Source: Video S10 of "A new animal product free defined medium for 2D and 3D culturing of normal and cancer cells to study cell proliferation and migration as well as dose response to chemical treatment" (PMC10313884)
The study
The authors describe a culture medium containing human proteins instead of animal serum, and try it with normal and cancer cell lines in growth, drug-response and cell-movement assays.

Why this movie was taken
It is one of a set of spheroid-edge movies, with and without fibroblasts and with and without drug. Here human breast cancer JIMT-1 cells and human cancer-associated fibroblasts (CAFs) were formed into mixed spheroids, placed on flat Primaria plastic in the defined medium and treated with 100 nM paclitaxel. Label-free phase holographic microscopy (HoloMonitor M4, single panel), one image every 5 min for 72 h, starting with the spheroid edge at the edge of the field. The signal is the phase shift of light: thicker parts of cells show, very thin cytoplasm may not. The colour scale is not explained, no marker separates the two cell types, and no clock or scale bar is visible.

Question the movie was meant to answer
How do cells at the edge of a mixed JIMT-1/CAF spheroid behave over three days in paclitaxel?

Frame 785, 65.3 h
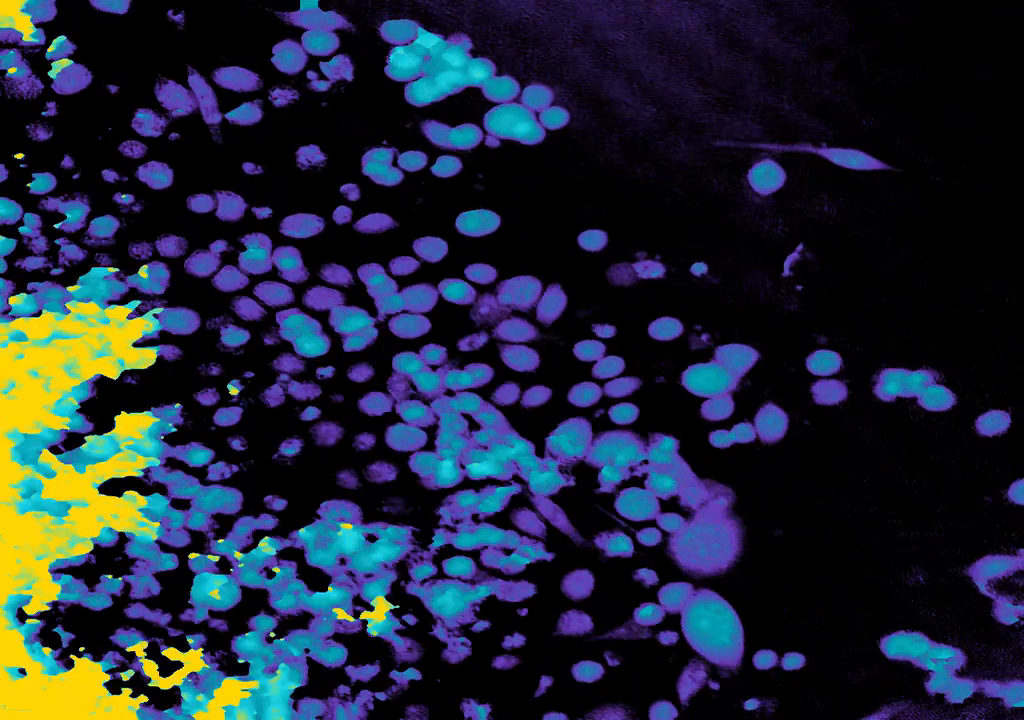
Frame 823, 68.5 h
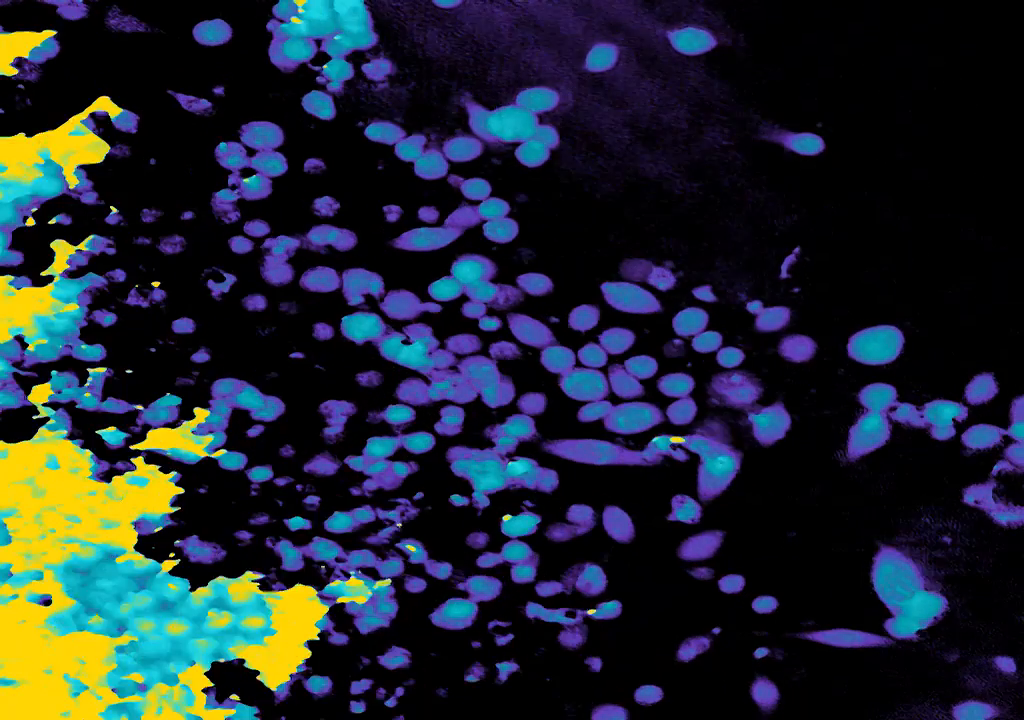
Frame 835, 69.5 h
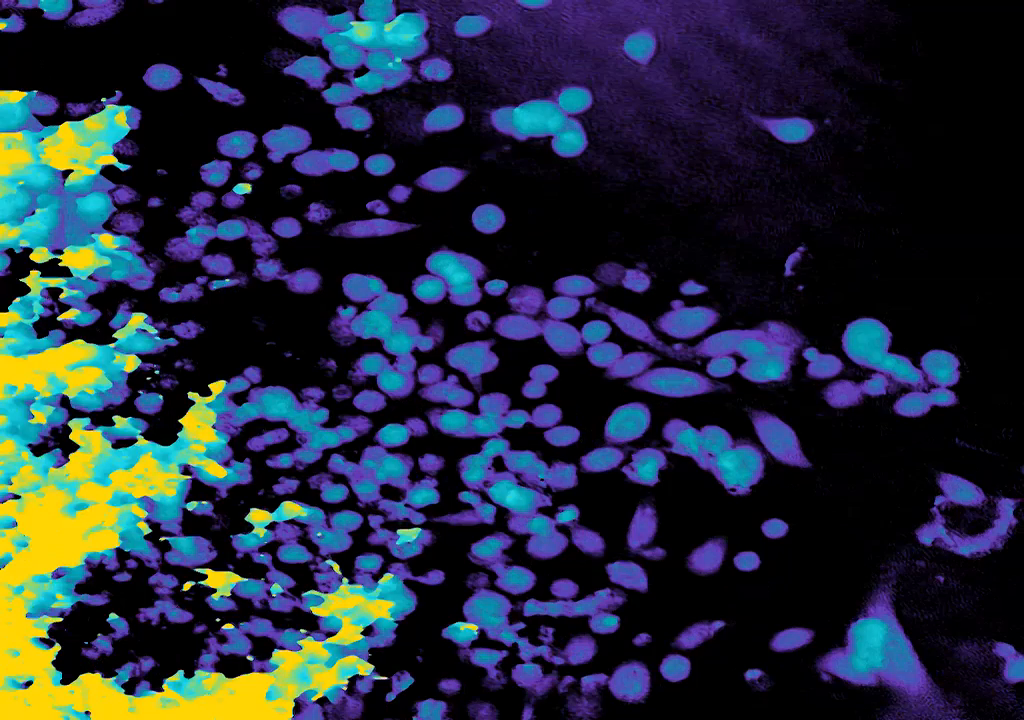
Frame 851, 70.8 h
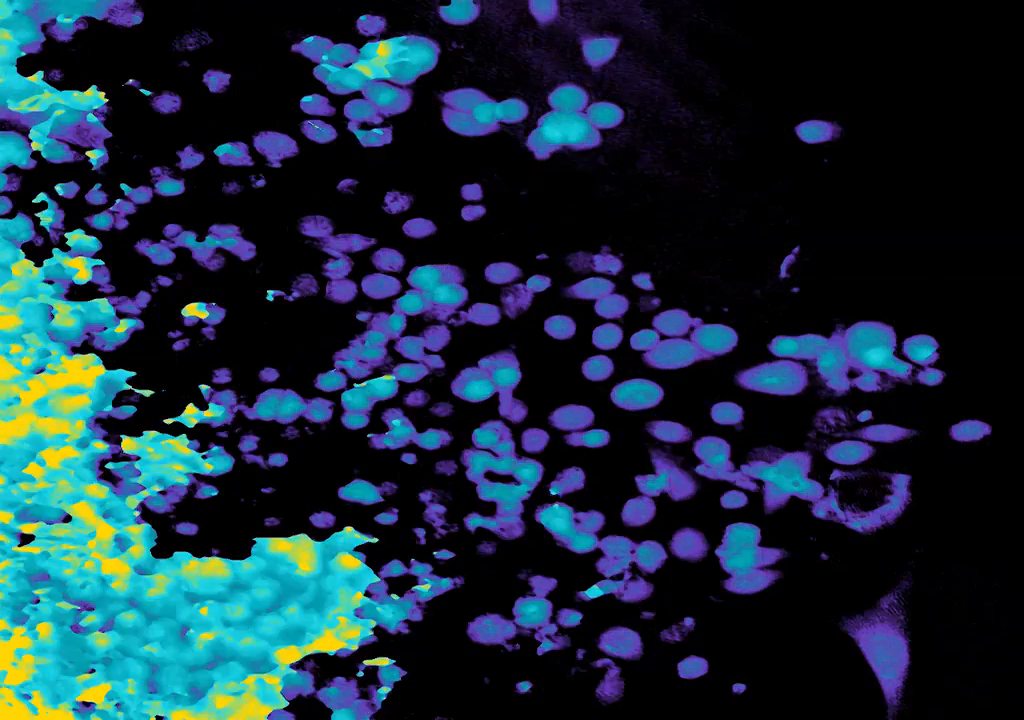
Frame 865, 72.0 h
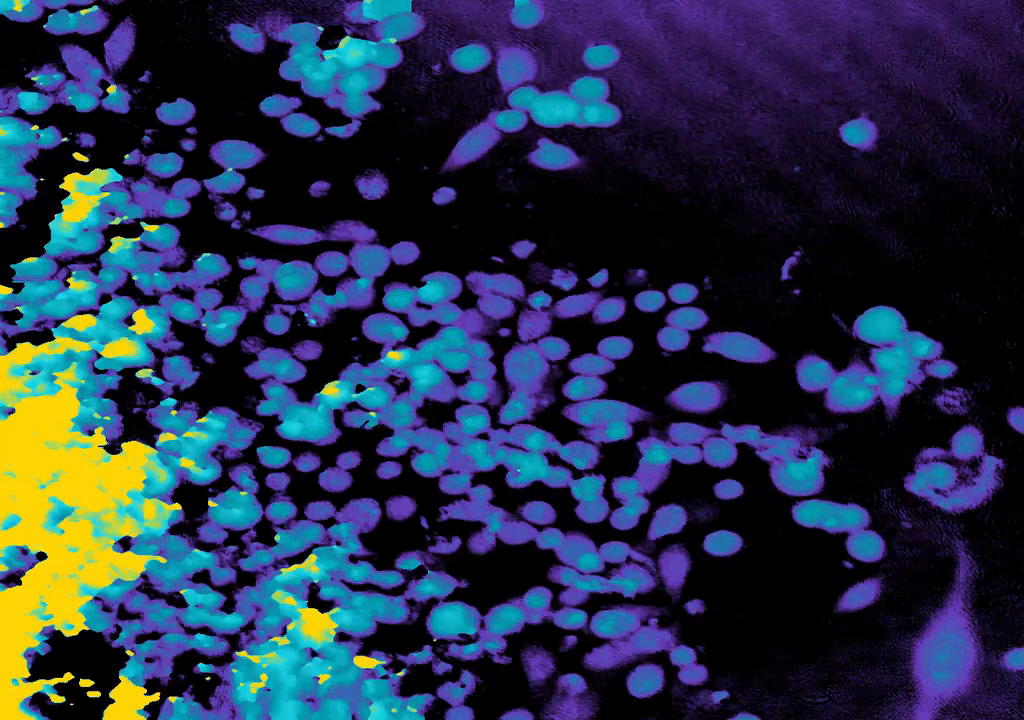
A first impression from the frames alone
A moving ring-shaped cell with a very thin or low-index centre, compact cells later within its curve. Seen: from about 65-68 h a large body appears as a textured rim around an almost signal-free centre. It is nearly a closed ring at 67.8 h, a crescent at 69.5-70.8 h, and has compact bodies in or over its curve at 72.0 h. It changes position yet keeps this form for hours. The notes call it a crescent cell without explaining the hollow. Inference: possibilities include a giant vacuole, a spread cell whose thickened rim surrounds a sub-threshold lamella, a cell wrapping around others (early engulfment or entosis), or several cells in a ring. No reading is established.

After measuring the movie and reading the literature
A drifting hollow cell of uncertain cause
One ring-shaped cell with an almost signal-free middle drifts through the last hours of this drug-treated spheroid movie; two untreated movies of the same cancer line also show cells with holes, so the drug and fibroblasts are not needed for hollow cells in general, but what makes this one hollow cannot be told.

The cause of the hollow cannot be settled from this file: raw phase, depth and labels are missing, and the black floor hides low and negative phase. What can be said is narrower.

One ring-shaped body is real. It enters at the lower right at about 63.7-64.3 h, is repeatedly cut by the field edge, and is fully in view from about 69.5 h. Identity before then is by eye. It travels about 106 px left and partly back, keeping its form, while field-wide shifts stay mostly below 3 px. The hole is at or barely above background, and the rim is slightly dimmer than ordinary cells. In ten frames, 83-96% of directions meet a rim, with a recurrent weak sector and some help from visiting cells.

The idea that it holds other cells is not supported. A compact cell touches its upper-left margin and later lies apart from it; bodies are in the curve only in the last frame, one sample.

The controls narrow the claim. In 2 of 5 other movies, both untreated and without fibroblasts, there are hollow cells: at least one in the S5 spheroid, huge, with a thick cap and thin smooth wall, reaching about 12,000 px, and at least two holed cells late in S4. Hollow JIMT-1 cells therefore do not require paclitaxel or fibroblasts. Whether the drug changes their frequency was not tested. None was obvious in a few frames of S7, S8 and S9, weak evidence because my automatic counts missed a known case.

I lean to a vacuole-like cavity, at about 40%. Several measurements oppose it: the rim is ragged rather than smooth, a detector that follows the S5 hole registers the S10 ring in only two frames, and the averaged hole has a weak central bump. The S5 hole itself contains a small bright body, so that case is not proven either. A thin, spread cell with a curved thick part is nearly as likely (33%): the authors say very thin cytoplasm is invisible, and a faint patch with a dot lies near the ring, though its tracking failed in several frames.

The source paper describes movement only; Fig. 5 is too coarse to show such a cell. Giant vacuoles in mammary cells are already published, in detached, actin-disrupted cells (PMC11542918). What remains is an unlabelled example of a familiar kind, and the S5 cell is the better one to follow.

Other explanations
Spread cell with a thickened curved rim around a sub-threshold lamella, about 33%: for, ragged inner edge, low rim, weak central bump, faint neighbouring patch and dot, and the paper's statement that very thin cytoplasm is not seen; against, mostly closed rim and no nucleus evident in the middle, and the dot localisation failed in several frames. Degenerating or ghost cell carried by neighbours, about 14%: for, ragged texture and small flower-like debris with a hole at upper left, frames 519-609; against, size and hours of coherent travel. Ring- or horseshoe-shaped nuclear mass of a giant cell, about 4%: untestable without a nuclear label. Entosis or wrapping around cells, about 5%: for, bodies in the curve at frame 865; against, one sample only and a nearly empty hole before it. Chance ring of separate cells, about 3%: against, coherent movement. Phase-reconstruction error, about 1%: against, it travels with the body over many frames without abrupt yellow steps; raw phase is unavailable.

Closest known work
Nearest opened: PMC11542918 (passages), giant unilocular vacuoles occupying most of the cell in matrix-detached mammary epithelial cells after actin disruption. Same: one giant cavity in a breast cell. Different: suspension, actin inhibitor, MCF-10A and primary cells, vacuoles identified directly. What is left as new: only a possible, unlabelled occurrence in attached JIMT-1 cultures in this defined medium. Also opened: PMC6085392 (passages), giant MDA-MB-231 cells surviving paclitaxel; no hollow ring in the passages returned. Abstracts only, not opened: PMC5342458 (cytoplasmic vacuolization is well known), PMC7563411 (entosis, crescent nucleus around a vacuole), PMC11790599 (methuosis in breast cancer cells). No JIMT-1 vacuole report in two targeted searches, which cover only openly licensed papers.

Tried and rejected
Stage drift as the cause of motion: rejected. Automatic hole counts across movies: found the S10 ring in few frames and missed the obvious S5 cell, so they are not evidence of absence. Closed-hole detector: follows the S5 hole, 2 frames only for S10, a result against a closed vacuole. Fixed-position S5 interior readings ranged from 6 to 563 because fixed points missed the moving hole or hit its contents, so they are not used. Engulfment at 72 h: unsupported, one sample. Dot co-movement: suggestive only. Micrometre sizes: not given, scale unknown and aspect distorted.

